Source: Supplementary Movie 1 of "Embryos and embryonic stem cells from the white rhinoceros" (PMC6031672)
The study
The authors apply assisted reproduction techniques to white rhinoceros eggs and sperm, derive stem cell lines from Southern White Rhinoceros embryos, and test which cell types those lines can form in culture.

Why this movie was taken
It belongs to the test of mesoderm (heart muscle) differentiation. Rhinoceros embryonic stem cells (passage 15-25) were grown on a Geltrex-coated plate until nearly confluent, treated for two days with CHIR99021 (a GSK3 inhibitor that activates WNT signalling), then switched to a cardiac medium containing IWP2. The movie shows living cells from this culture in a single greyscale transmitted-light view. No fluorescent marker is mentioned or visible, so brightness reflects optical contrast, not a reporter. The day of differentiation, which of the two cell lines was used and the exact imaging mode are not stated. 59 frames, about 0.26 s apart; the printed clock runs from 0 to 14.932 s. Scale bar 50 µm.

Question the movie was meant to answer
Do the cells in this culture show any movement over the recording, and if so, where in the field, of what kind and with what timing?

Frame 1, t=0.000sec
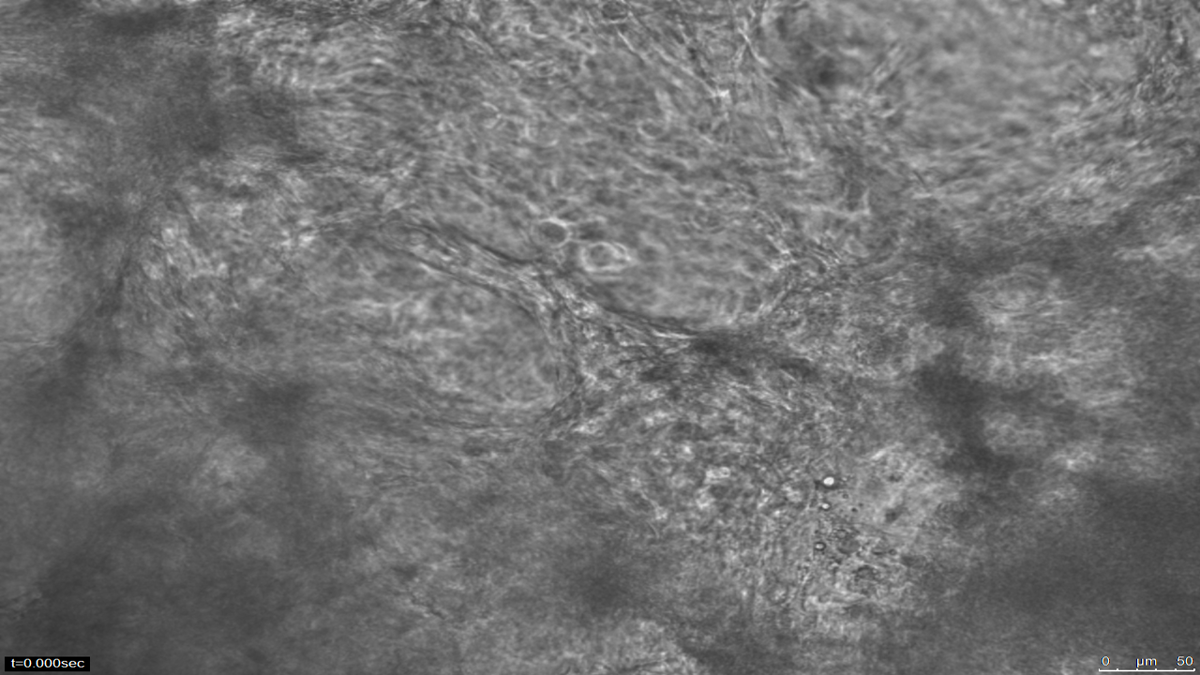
This culture is rhinoceros embryonic stem cells being steered toward heart muscle. CHIR99021 blocks GSK3, so β-catenin accumulates and, in other mammalian stem cells, drives a mesoderm-like fate; IWP2 then stops the cells secreting WNT, which allows mesoderm to become cardiac. Cardiomyocytes made this way in other species beat without nerves: spontaneous depolarisation lets calcium in, stored calcium is released, sarcomeres shorten, and gap junctions pass the excitation to neighbours. The movie asks whether any cells here do that. A beat should appear as a brief, recurring pull that relaxes back to the same position, unlike crawling or drift, though at 0.26 s per frame a twitch may occupy only one or two frames.

At this moment the cells form a thick, continuous and uneven tissue, with parts lying out of focus. Elongated, aligned cells or fibres make strands that border smoother, rounded territories and converge on a dense junction at the centre, above a granular, crowded cell mass holding small refractile bodies, perhaps lipid droplets or dying cells. That cable-like layout could transmit tension, but stromal cells can align the same way. No striations are resolved, so neither cardiac identity nor contractile phase can be judged from one still frame.

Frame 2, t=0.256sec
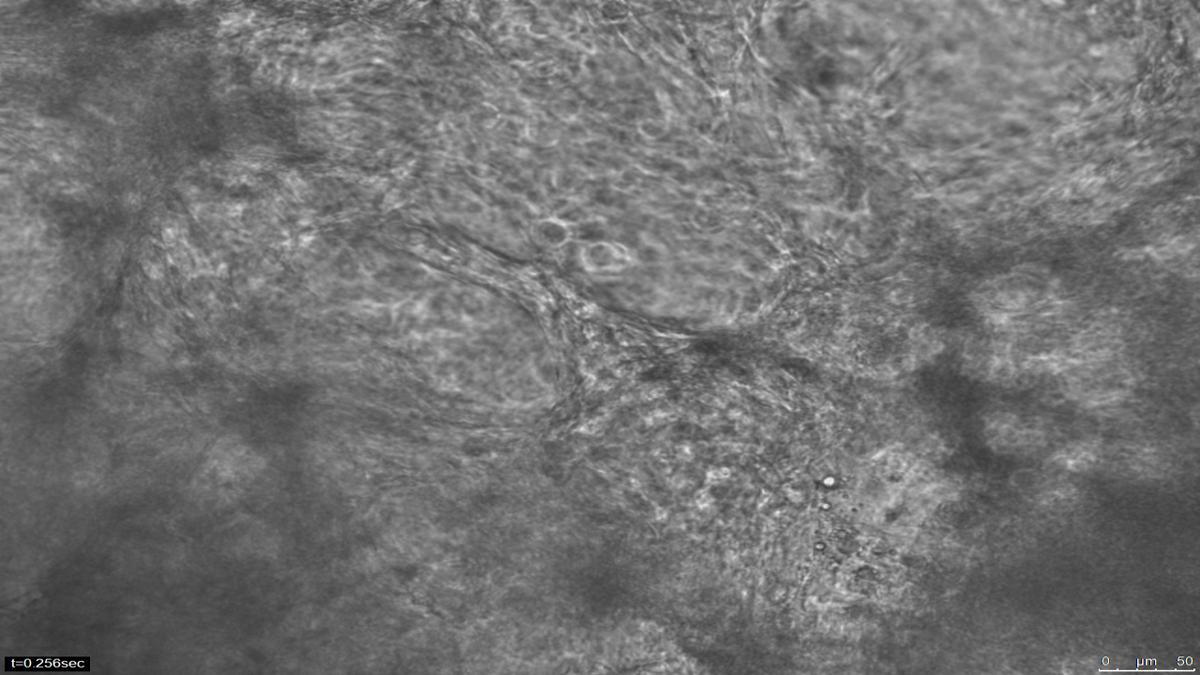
The cell mass just below the central junction eases very slightly outward over this quarter-second, as if finishing a contraction that began before the recording. Its two flanks, about 125 µm apart, separate by only about 0.35 µm, and the edge of the strand above shifts with them. The smoother territories and the ring-shaped outlines show no comparable change, so this is local and not a jolt of the dish.

The movement is too small to name by itself. In a heart-like cell it would be the last of relaxation, as calcium is pumped back into stores and sarcomeres lengthen. It could also be the edge of a twitch that fell mostly between the two exposures, or slight local refocusing. Crawling cells would hardly move this far in 0.26 s. The second moment is the better resting position against which any later pull and recoil can be judged, and a repeat in this same mass is what would reveal a beat.

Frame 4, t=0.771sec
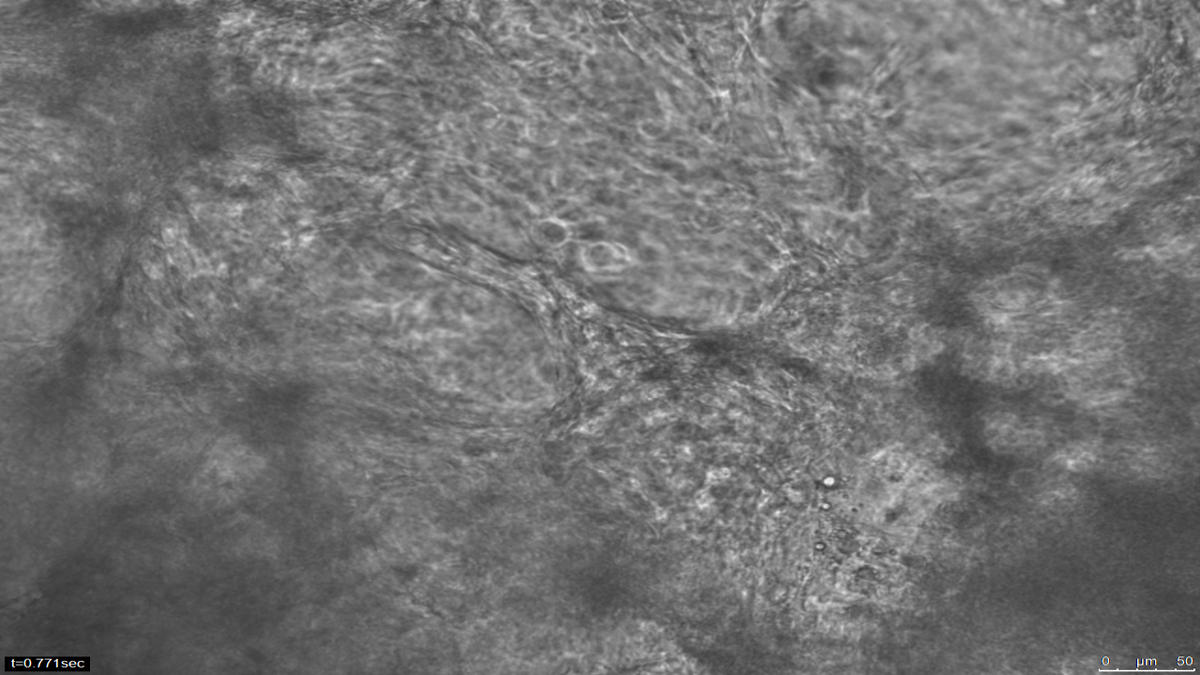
The tissue is now at rest, with no pull or recoil that I can separate from flicker since 0.26 s, so the quiet period spans about half a second. The strands keep their curvature into the dense central junction, the ring-shaped outlines hold their spacing, and the refractile bodies in the granular mass stay put. A contracting cell group should shift such landmarks relative to one another, because the cells are joined into a continuous sheet.

This confirms the arrangement at 0.26 s as a resting reference and makes rapid, continuous beating with large displacement less likely here. It still fits slow pacemaking: in stem-cell-derived cardiomyocytes of other species, rests of this length between beats are common. If the faint settling at the start was the end of a beat, these cells would now be depolarising slowly toward the next. Cells that have not built working sarcomeres, or passive stromal tissue, would look equally still, so contractility remains undecided.

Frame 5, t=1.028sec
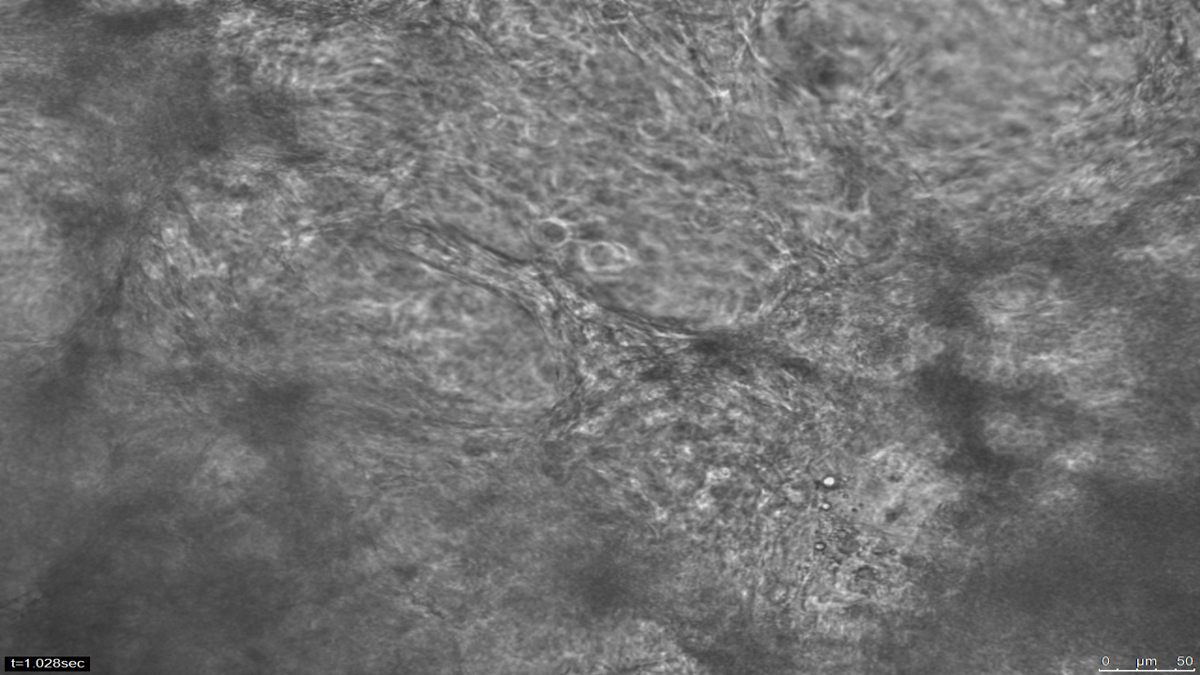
The tissue is still mechanically quiet at about one second, now some 0.8 s after the slight movement at the start. The strands flanking the dense central junction, the fibres fanning out from it and the smoother territory above keep their shapes and spacing. Around that junction I see no shortening or recoil beyond flicker. The refractile bodies in the granular mass also stay in place, so no pull reaches them.

If cardiomyocytes are present, they are probably between beats, with calcium cleared from the cytosol and sarcomeres relaxed. Human stem-cell cardiomyocytes made with CHIR and IWP2 can beat only about 40 times a minute or fewer (PMC6831300), leaving pauses longer than this, so the silence does not yet count strongly against them. It does make sustained, large-amplitude beating much faster than about one per second less likely in this field, though brief twitches could fall between exposures. Non-contractile mesodermal or stromal cells would look the same.

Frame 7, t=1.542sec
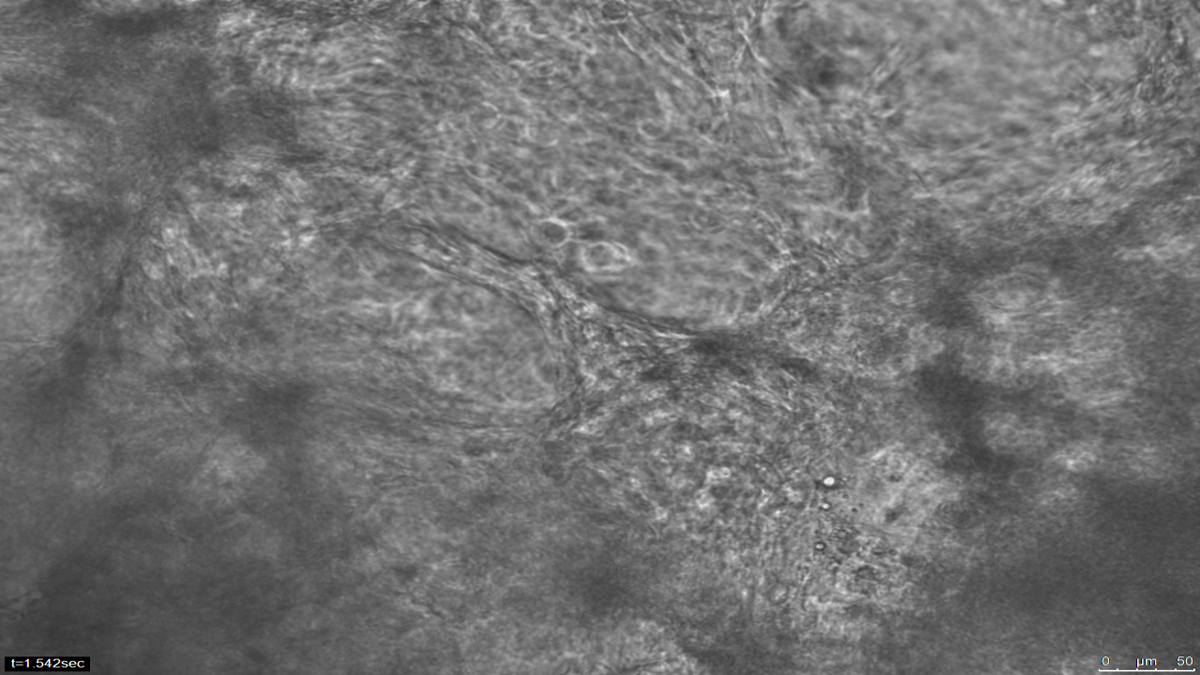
The cell mass just below the central junction contracts and relaxes within this half-second. At about 1.29 s its texture blurs into arc-like streaks as cells on all sides draw toward a point roughly 45 µm below the junction. The two flanks, about 125 µm apart, approach by about 1.8 µm, or 1.5%. By 1.54 s more than nine-tenths of that has reversed. The brightest refractile body, at the margin of the mass, is pulled about 0.7 µm inward and returns, whereas the ring-shaped outlines move less than 0.3 µm, so this is a local pull and not a shift of the field.

Probably these cells released calcium, shortened and lengthened again as calcium was pumped back. An inward pull from every side fits active shortening better than optical flicker or a focus change, and reversal this fast doesn't fit crawling. The mass is the same one that eased outward at the start, so this may be its second beat. One full event does not make a rhythm, and recurrence here would be the test.

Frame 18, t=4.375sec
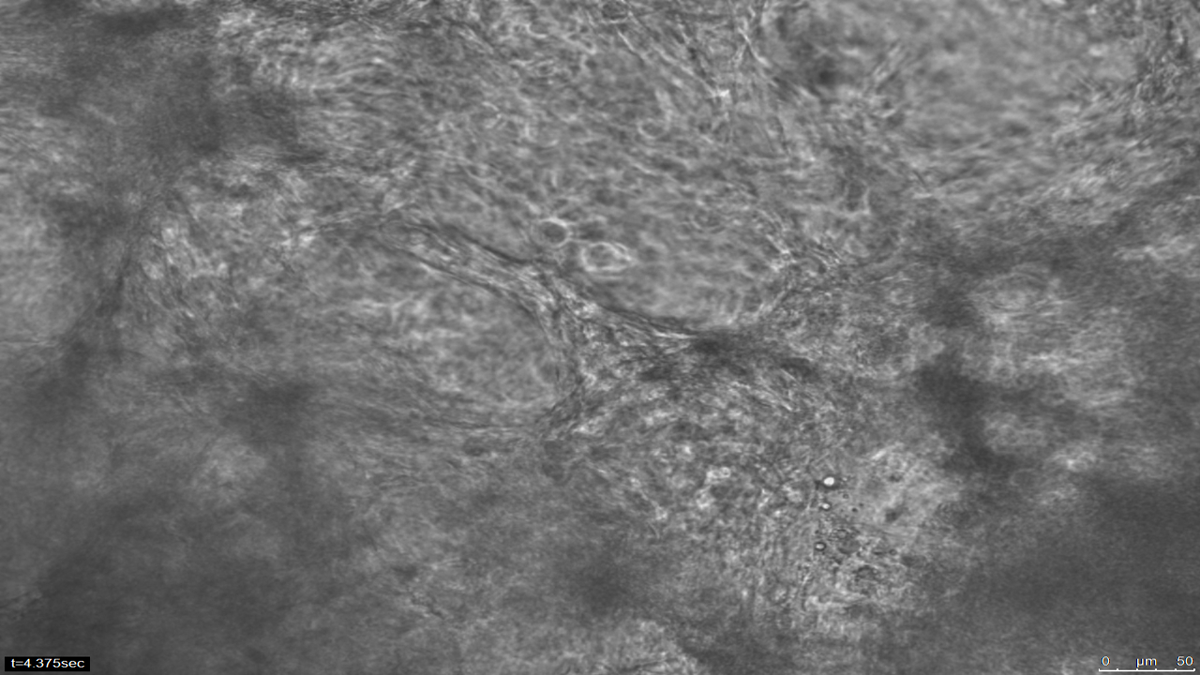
The cell mass below the central junction contracts twice in this interval, which turns the earlier event into a repeating beat. At 2.83 s its flanks draw together by about 0.9 µm and spread again by the next frame. These cells then rest from 3.35 to 3.86 s. At 4.12 s they shorten by about 1.5 µm, their texture smears into arcs, and by 4.38 s about nine-tenths has recovered. The brightest refractile body is tugged about 0.6 µm inward at 4.12 s while the ring-shaped outlines barely move, so the pull is local but reaches past the granular mass.

The three contractions lie about 1.5 and 1.3 s apart, near 40 per minute, within sampling error of regular. Recurrence at one site with full recovery suits a pacemaker: probably a calcium pulse shortens coupled cells, then reuptake lets them relax elastically. The smaller pull at 2.83 s may be a beat caught off its peak, or a weaker one. The speed rules out crawling and typical smooth muscle. Cardiomyocytes are the likely source, given the protocol, although stem-cell-derived skeletal myotubes can also contract spontaneously (PMC5760720).

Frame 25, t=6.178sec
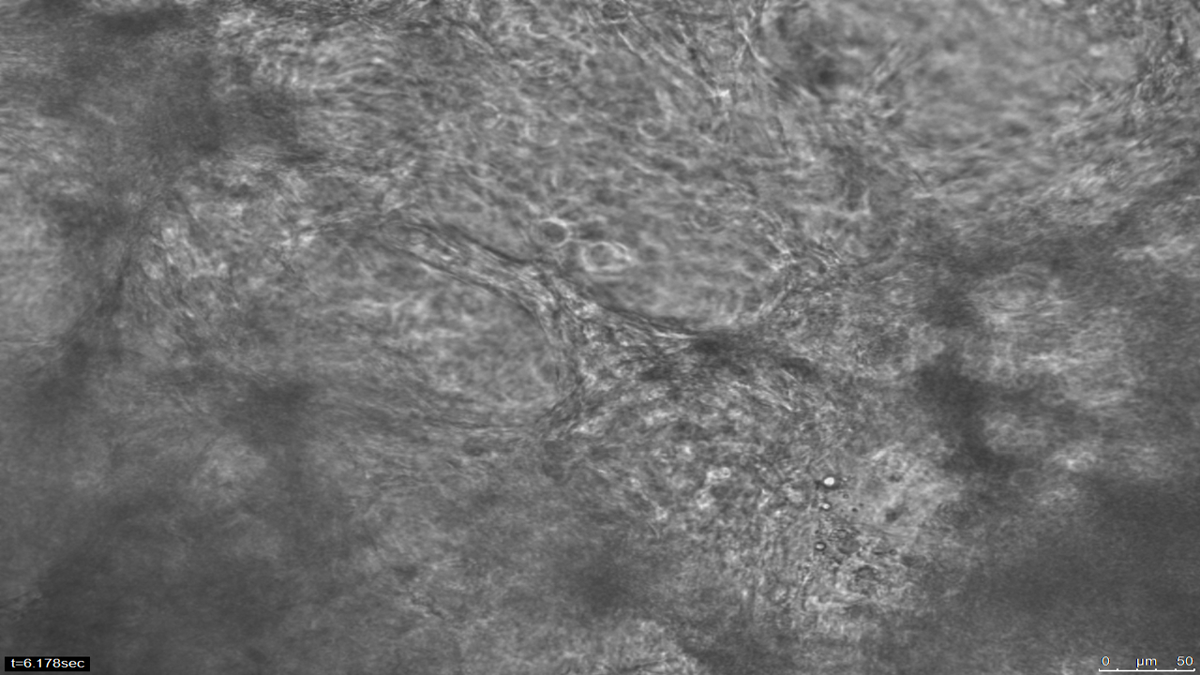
The cell mass below the central junction beats again and relaxes, so a regular pacemaker now looks likely. These cells rest from 4.63 to 5.41 s. At 5.66 s their flanks draw together by about 1.9 µm, the texture smears into arcs and the junction fibres soften; by 5.92 s the pattern is back. The brightest refractile body is again drawn about 0.7 µm inward and released, and the ring-shaped outlines barely move, so the active patch stays the same.

This beat follows the last by 1.5 s, close to the two earlier intervals, which keeps the rhythm near 40 per minute. The rest between beats would let the membrane drift back to threshold while calcium is cleared. Relaxation has a fast part, over within one frame, and a faint remainder that fades over the next frame or two; human stem-cell cardiomyocyte sheets also relax in a fast and a slow phase (PMC7511828). At 6.18 s the tissue matches its earlier resting arrangement, so the deformation is elastic, with no lasting rearrangement. Cardiomyocytes remain the likely source, but cell identity is unproven.

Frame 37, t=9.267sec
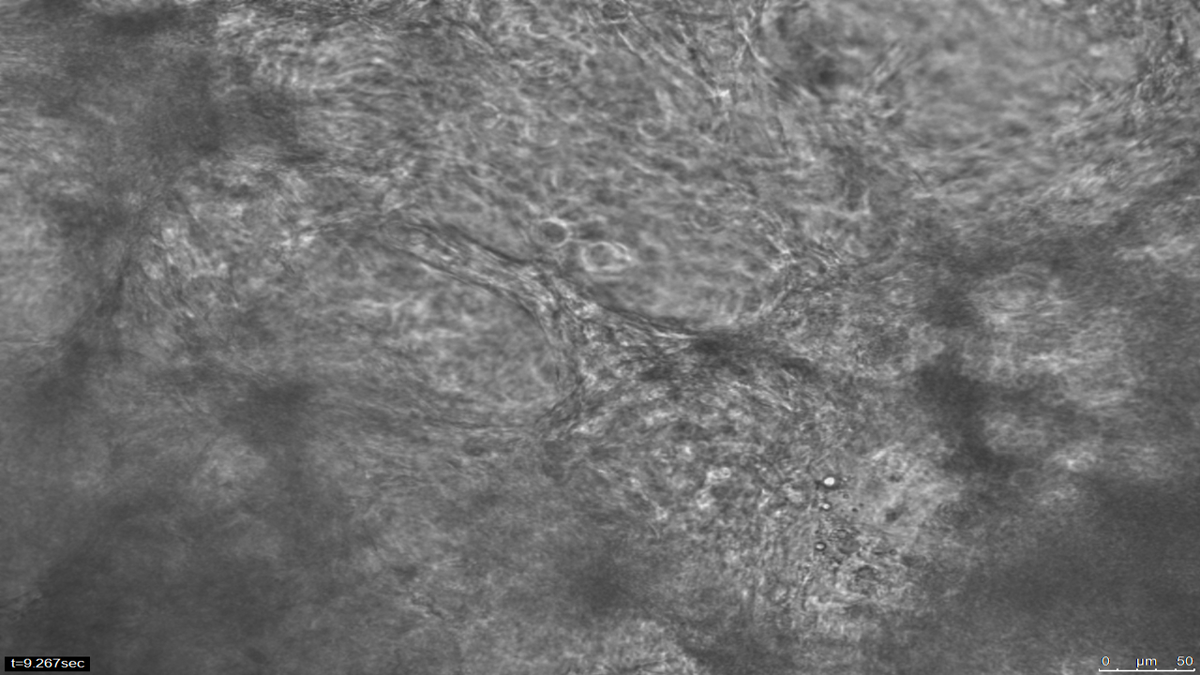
The cell mass below the central junction beats twice more, extending the same local rhythm past eight seconds. At 7.21 s its flanks draw together by about 3.8 µm, or 3%, the largest shortening yet recorded, and the brightest refractile body is pulled about 1.2 µm inward. The strand beside the ring-shaped outlines turns brighter and more continuous and swings about 1.5 µm sideways, away from them; the nearer outline shifts about 0.6 µm. After resting from 7.72 to 8.50 s, the mass shortens again at 8.75 s by about 1.2 µm and has recovered by 9.01 s.

Both intervals are about 1.5 s, so the pacemaker holds near 40 per minute, and sporadic twitching is now unlikely. The threefold difference between these two pulls need not mean uneven force: at this sampling, an exposure catches a brief beat at its peak or on its way up or down. The strand may be tightened by the patch or contain shortening cells itself. By 9.27 s the tissue matches its 6.18 s arrangement, so repeated contraction has left no visible lasting deformation. Cardiomyocytes remain the best explanation, but this contrast cannot confirm them.

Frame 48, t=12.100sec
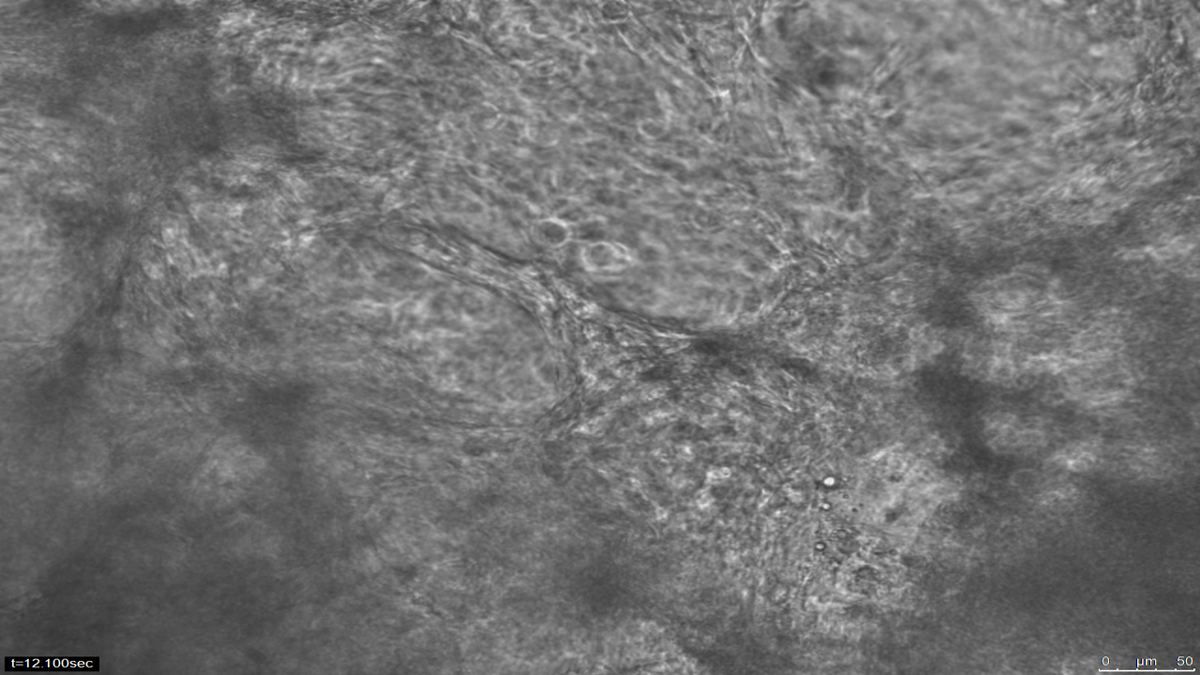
The cell mass below the central junction keeps beating through this interval, once faintly and once fully. At 10.30 and 10.56 s its flanks are drawn in by only about 0.2 to 0.3 µm, with the same inward pattern. These two exposures probably fell on either side of a beat whose peak went unrecorded. The cells then rest from 10.81 to 11.58 s, and at 11.84 s they shorten by about 3.1 µm and smear into arcs, recovering by 12.10 s. The strand entering the junction again looks brighter and more continuous and swings about 1.4 µm sideways, away from the ring-shaped outlines.

If the faint event peaked near 10.4 s, its intervals on both sides are 1.4 to 1.7 s, so no beat has been skipped and the rhythm stays near 40 per minute, probably with one calcium rise and reuptake per beat. The strand's sideways swing shows that it moves with the beat and does not merely drift out of focus, though a change of focus may add to its brightness. The resting structure matches 9.27 s, so there is no visible fatigue, spread or lasting remodelling. The sustained rhythm favours cardiomyocytes, without identifying the cells.

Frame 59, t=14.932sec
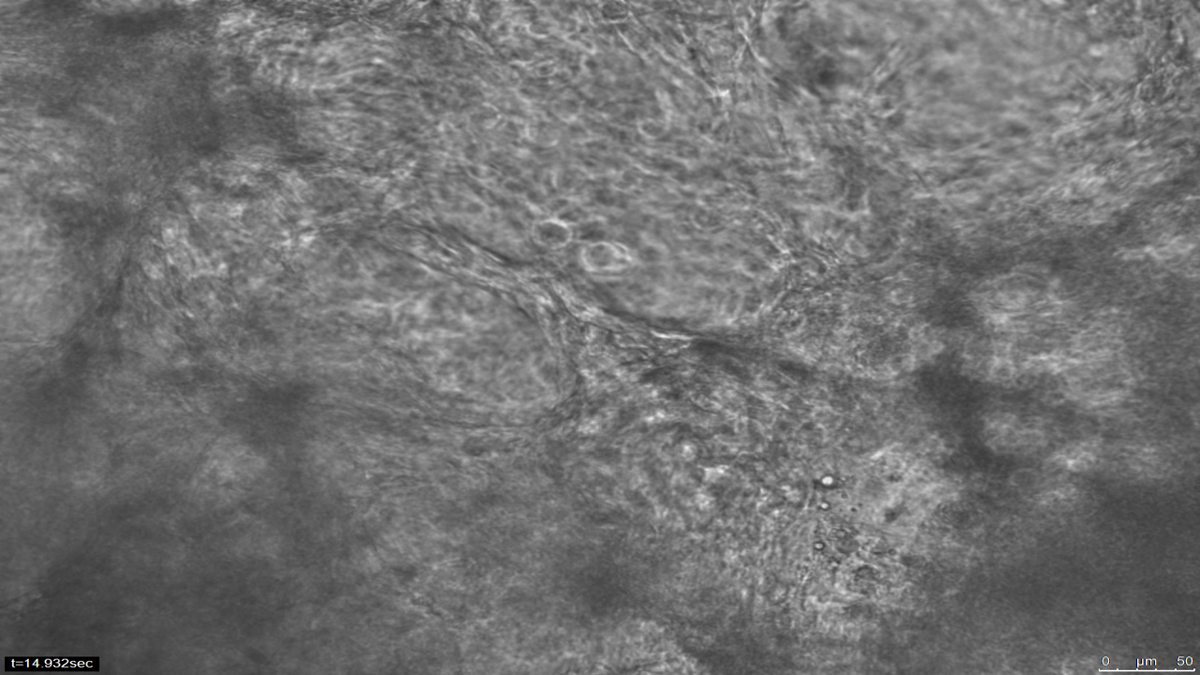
The cell mass below the central junction beats once weakly and is contracting strongly as the recording ends. At 13.13 s its texture blurs and its flanks draw in by about 0.4 µm, with a trace left at 13.39 s. It rests from 13.64 to 14.67 s, then within one frame shortens by about 2.8 µm and smears into arcs. The strand again turns bright and continuous up to the junction and swings about 1.4 µm sideways. The brightest refractile body is drawn about 1 µm inward, while the nearer ring-shaped outline moves about half that and the smoother territories hardly at all. Relaxation from this beat isn't seen.

Nine intervals between 1.29 and 14.93 s average 1.5 s, so the pacemaker has held about 40 per minute without a visible skip. The latest full contractions are no smaller than the first, which argues against fatigue, and the weak ones fit beats caught away from their peak. Repeated sideways motion supports tension or active shortening in the strand. Local, rapid, reversible and recurring contraction is well supported; cardiomyocytes driven by spontaneous calcium pulses are its likeliest source, though cardiac markers or calcium imaging would be needed to confirm this.

